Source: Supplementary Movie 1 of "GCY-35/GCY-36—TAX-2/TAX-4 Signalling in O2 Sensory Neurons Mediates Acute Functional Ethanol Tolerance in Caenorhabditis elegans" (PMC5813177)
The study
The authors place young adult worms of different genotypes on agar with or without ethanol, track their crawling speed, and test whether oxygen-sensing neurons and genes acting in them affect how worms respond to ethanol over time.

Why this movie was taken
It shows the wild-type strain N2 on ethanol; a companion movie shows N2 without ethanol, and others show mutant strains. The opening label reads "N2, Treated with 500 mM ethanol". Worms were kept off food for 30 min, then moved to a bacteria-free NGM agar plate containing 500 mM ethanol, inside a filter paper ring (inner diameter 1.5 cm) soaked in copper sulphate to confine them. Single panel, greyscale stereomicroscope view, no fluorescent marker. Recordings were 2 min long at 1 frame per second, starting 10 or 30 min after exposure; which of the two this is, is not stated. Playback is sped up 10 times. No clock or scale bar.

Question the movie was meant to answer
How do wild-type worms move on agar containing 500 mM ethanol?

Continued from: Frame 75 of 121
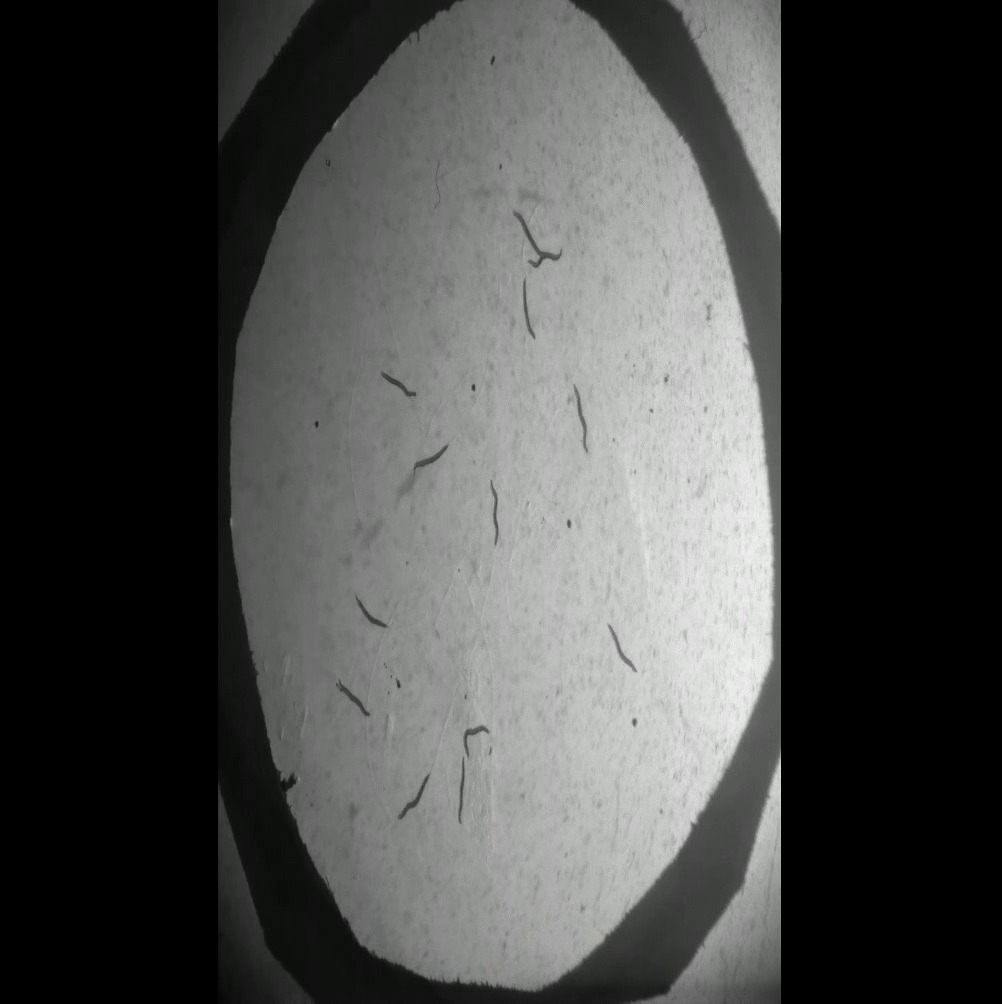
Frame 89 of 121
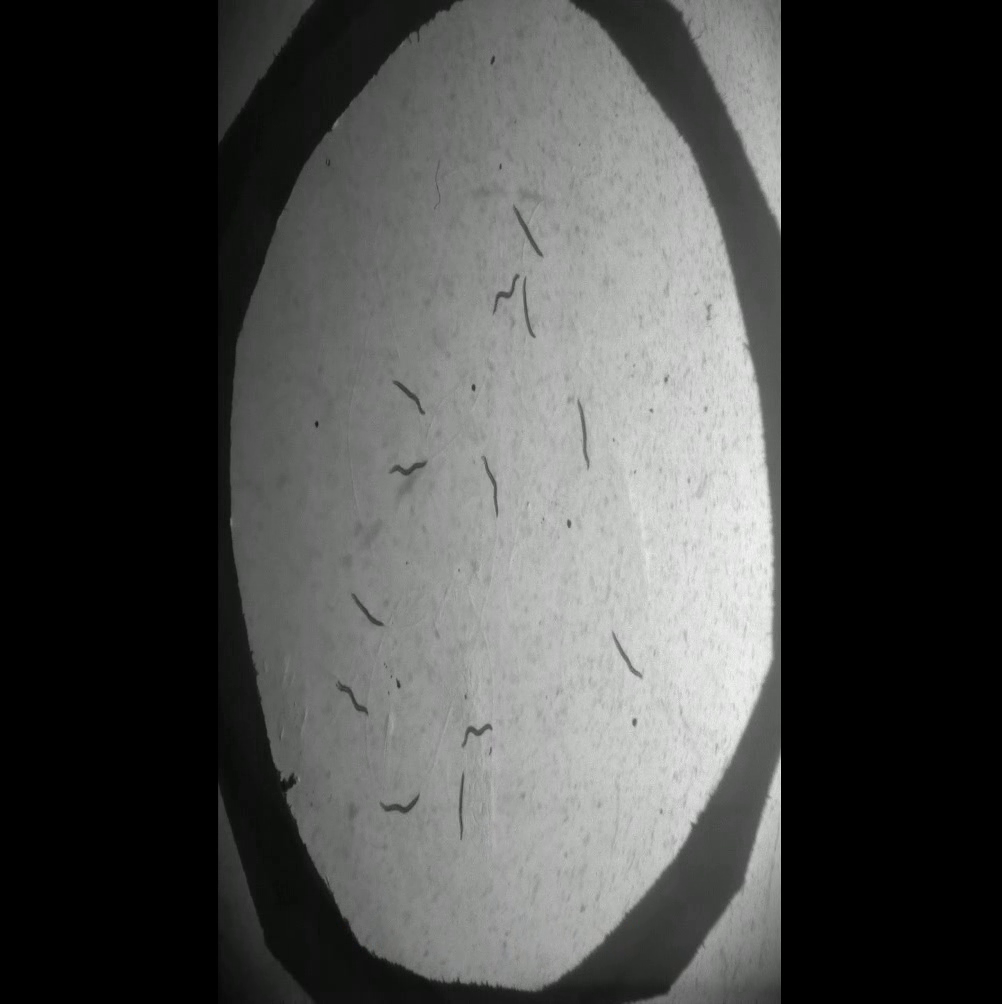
Ethanol has not abolished sustained crawling: one animal now makes the most sustained fast run so far. The S-bent worm in the top-centre group stays nearly still against its neighbour for five seconds, then slides off past the worm below. It covers about 1.2 body lengths in nine seconds (roughly 130 µm/s), keeping deep bends along its body, so its motor neurons can pass on repeated bends. This qualifies my view that sustaining runs generally fails; the deficit differs between worms and moments.

Reversal still switches quickly. The upper worm of the bottom pair creeps forward after its turn, then in the last two seconds slips back to nearly its starting place and posture. The lowest-left worm rounds a gradual turn, advancing about half a body length, with its rear following.

Others stay depressed. The central worm slows after five seconds, and the worm to the right of the top-centre group creeps, then stalls nearly straight. Uneven ethanol sensitivity or acute tolerance could explain this spread.

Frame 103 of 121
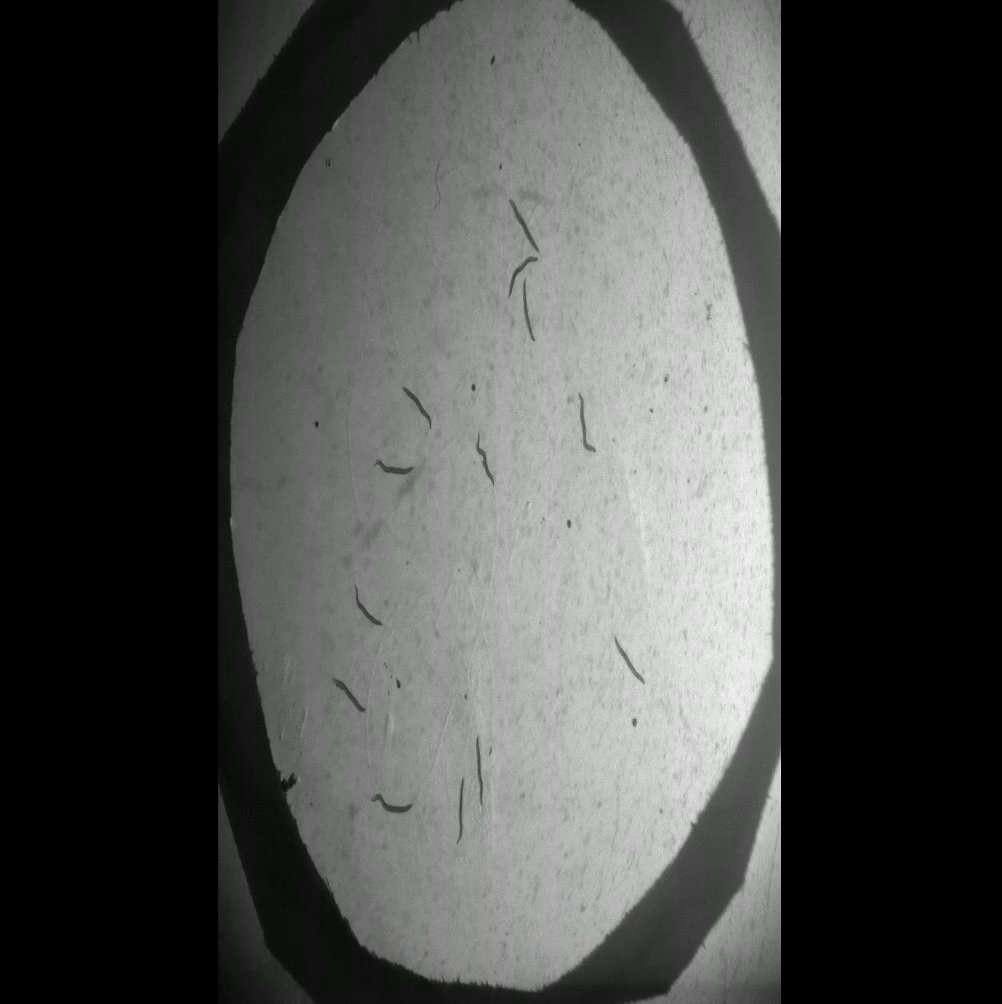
The upper worm of the bottom pair completes a second turn after its slip back, showing that its motor circuit can still pass a bend along the whole body. Its probable head curls round over about five seconds, then leads off roughly perpendicular to its old course. The body follows through nearly the same place on the agar, so the bend moves toward the tail. Within about twelve seconds the worm is straight and has nearly stalled.

Elsewhere, drive stays weak. The fast runner of the top-centre group ends its run within about two seconds, reverses direction and creeps back roughly 0.6 body length in twelve seconds (about 55 µm/s), its bends flattening as it returns to the worm above. The central worm creeps at about 30 µm/s. Of the two leftward-creeping worms, the left-centre one gains about a third of a body length and the lowest-left one a quarter while their leading tips hook, so their bends still spread, only slowly.

The worm right of the top-centre group withdraws slightly and hooks its lower end, resembling a reorientation. Strong turns and weak runs therefore still coexist.

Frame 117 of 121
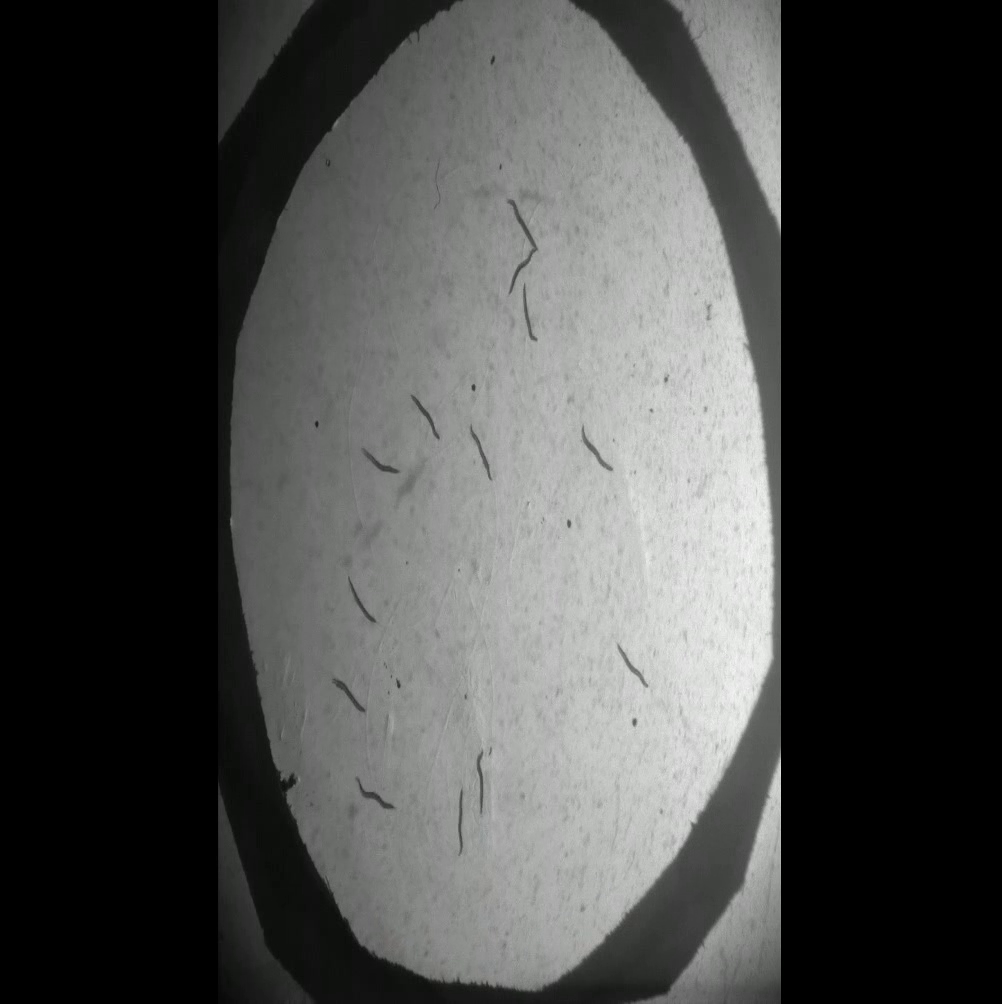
The locomotor circuit still turns a sharp bend into a new course, but again for only a short run. The worm right of the top-centre group leads off with its hooked lower end, and the rest of its body follows through that bend at nearly the same place on the agar. It covers about half a body length, mostly in the first five to seven seconds, then slows as it straightens.

The middle worm of the top-centre group backs off from the worm above, deepens its S-bend, then returns to touch it, so direction switching persists. The trigger is unclear; contact or a spontaneous reversal could explain it.

The two leftward-creeping worms gain roughly 0.4 body length each (about 30 µm/s). The left-centre worm simply keeps its earlier pace, while the lowest-left one speeds up, which supports slow rather than blocked spread of their head bends. The central worm flattens with little net progress, and one lower-left worm stays put, so slow, uneven drive still describes the population.

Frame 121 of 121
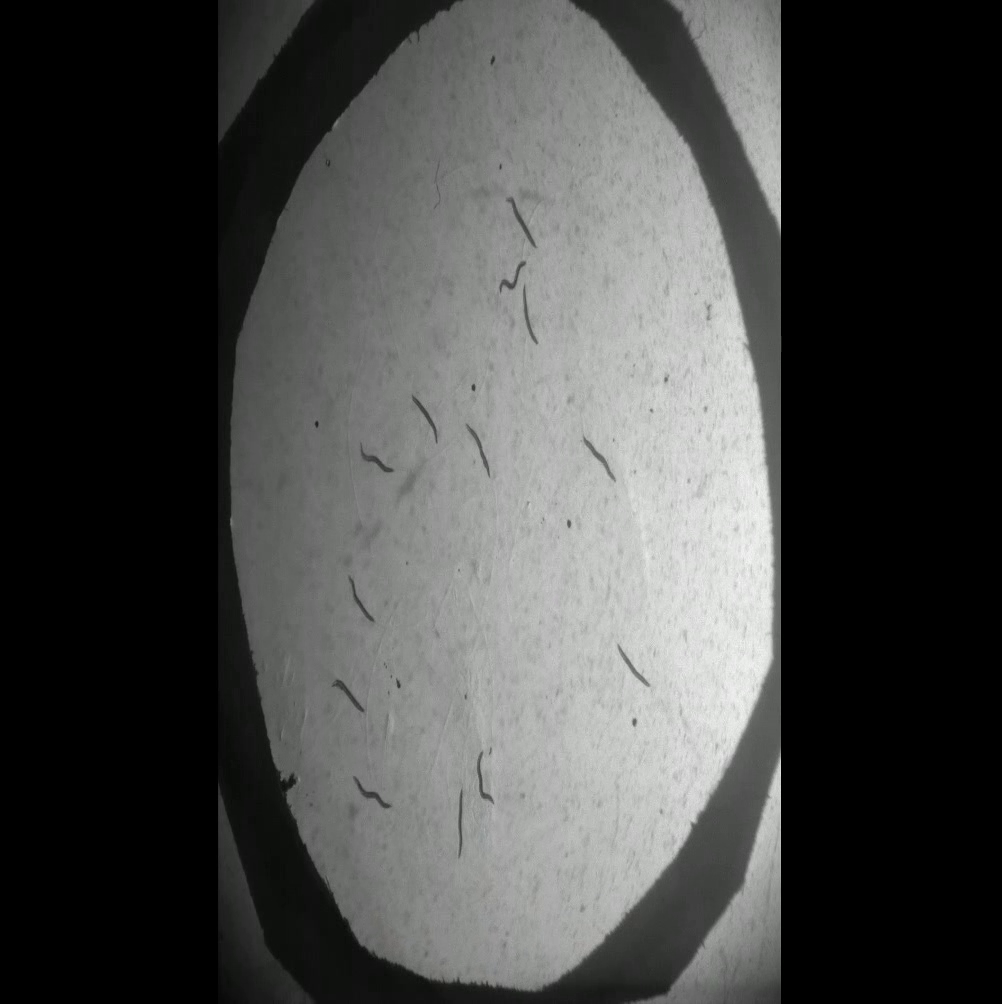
One worm switches abruptly from rest to strong bending, so ethanol has not removed the ability to start fast movement. For about two seconds the middle worm of the top-centre group stays touching its upper neighbour; then it withdraws, throwing its lower end into deep bends and shifting roughly a third of a body length in two seconds, near untreated speeds. A reversal triggered by touch is possible, but the delay also allows a spontaneous switch. The upper worm of the bottom pair hooks its lower end sideways with little displacement, perhaps beginning a turn.

The worm right of that group straightens but keeps creeping at roughly 45 µm/s. The two leftward-creeping worms curl or bend while gaining little ground, and several others barely move.

Overall, these N2 worms remain mobile on ethanol, mostly slow with intermittent bursts. Unsteady motor drive fits this, but the movie cannot identify the molecular target or show tolerance without other time points and untreated worms.

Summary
Each worm crawls by passing alternating muscle contractions along its body, while command interneurons set direction. In other work, ethanol depresses this circuit largely through SLO-1 potassium channels in neurons [PMC4158801].

From the first image (frame 11), all 13 worms were on the ethanol agar. Most held shallow postures and shifted slowly: worms that could be followed singly moved below 40 µm/s about 80% of the time, with a median near 18 µm/s. Several paused, reversed and turned: the left worm was deeply folded at frame 42, and the upper worm of the bottom pair abandoned one sideways excursion (frames 42–56), then turned twice (about frames 70–100). Brief bursts reached roughly 120–190 µm/s, including a nine-second run ending at frame 89 and strong bending near frame 121.

Net shifts from frame 11 to 121 ranged from almost none (one lower-left worm) to about three body lengths (the left-centre worm). The lower worm of the bottom pair looked almost still but crept about 0.8 body length after frame 61.

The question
Wild-type worms on 500 mM ethanol stay mobile but mostly crawl slowly and unevenly, with pauses, reversals, turns and short bursts. Slow creeping is clearest between frames 56 and 60 and across frames 61–121; frames 42, 75 and 103 show turning, and frame 89 ends the longest fast run. Comparing frames 11 and 121 shows the spread between worms.

The movie answers how they move clearly, but alone only partly shows what ethanol does. In the companion untreated N2 movie, worms crossed much of the ring at a median near 200 µm/s with clearly deeper bends, so these worms are strongly slowed and flattened. Exposure time is unstated, and speeds rely on the ring diameter. One movie cannot show tolerance. Both groups lacked food, so food deprivation alone does not explain the slowing.

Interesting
1. Turning survives better than sustained running. Ethanol may spare neck motor control and reversal commands while weakening the drive that maintains runs. Moderately sure of the pattern, unsure of the cause. Test: score turns and run lengths with and without ethanol, and image calcium in command interneurons and motor neurons.

2. One lower-left worm alternates between S-bent and straighter postures (frames 11, 42, 89, 121) yet gains no ground. Its bends may fail to travel, or short forward and backward moves may cancel. Sure of the lack of progress, unsure why. Test: map curvature along the body at a higher frame rate.

3. Nearly straight worms still creep, notably the lower worm of the bottom pair. It stays almost straight even allowing for the lengthwise stretch, so very shallow waves may suffice for thrust. Fairly sure of the creeping, unsure of the mechanism. Test: magnify, and compare wave amplitude with speed, including *slo-1* mutants.

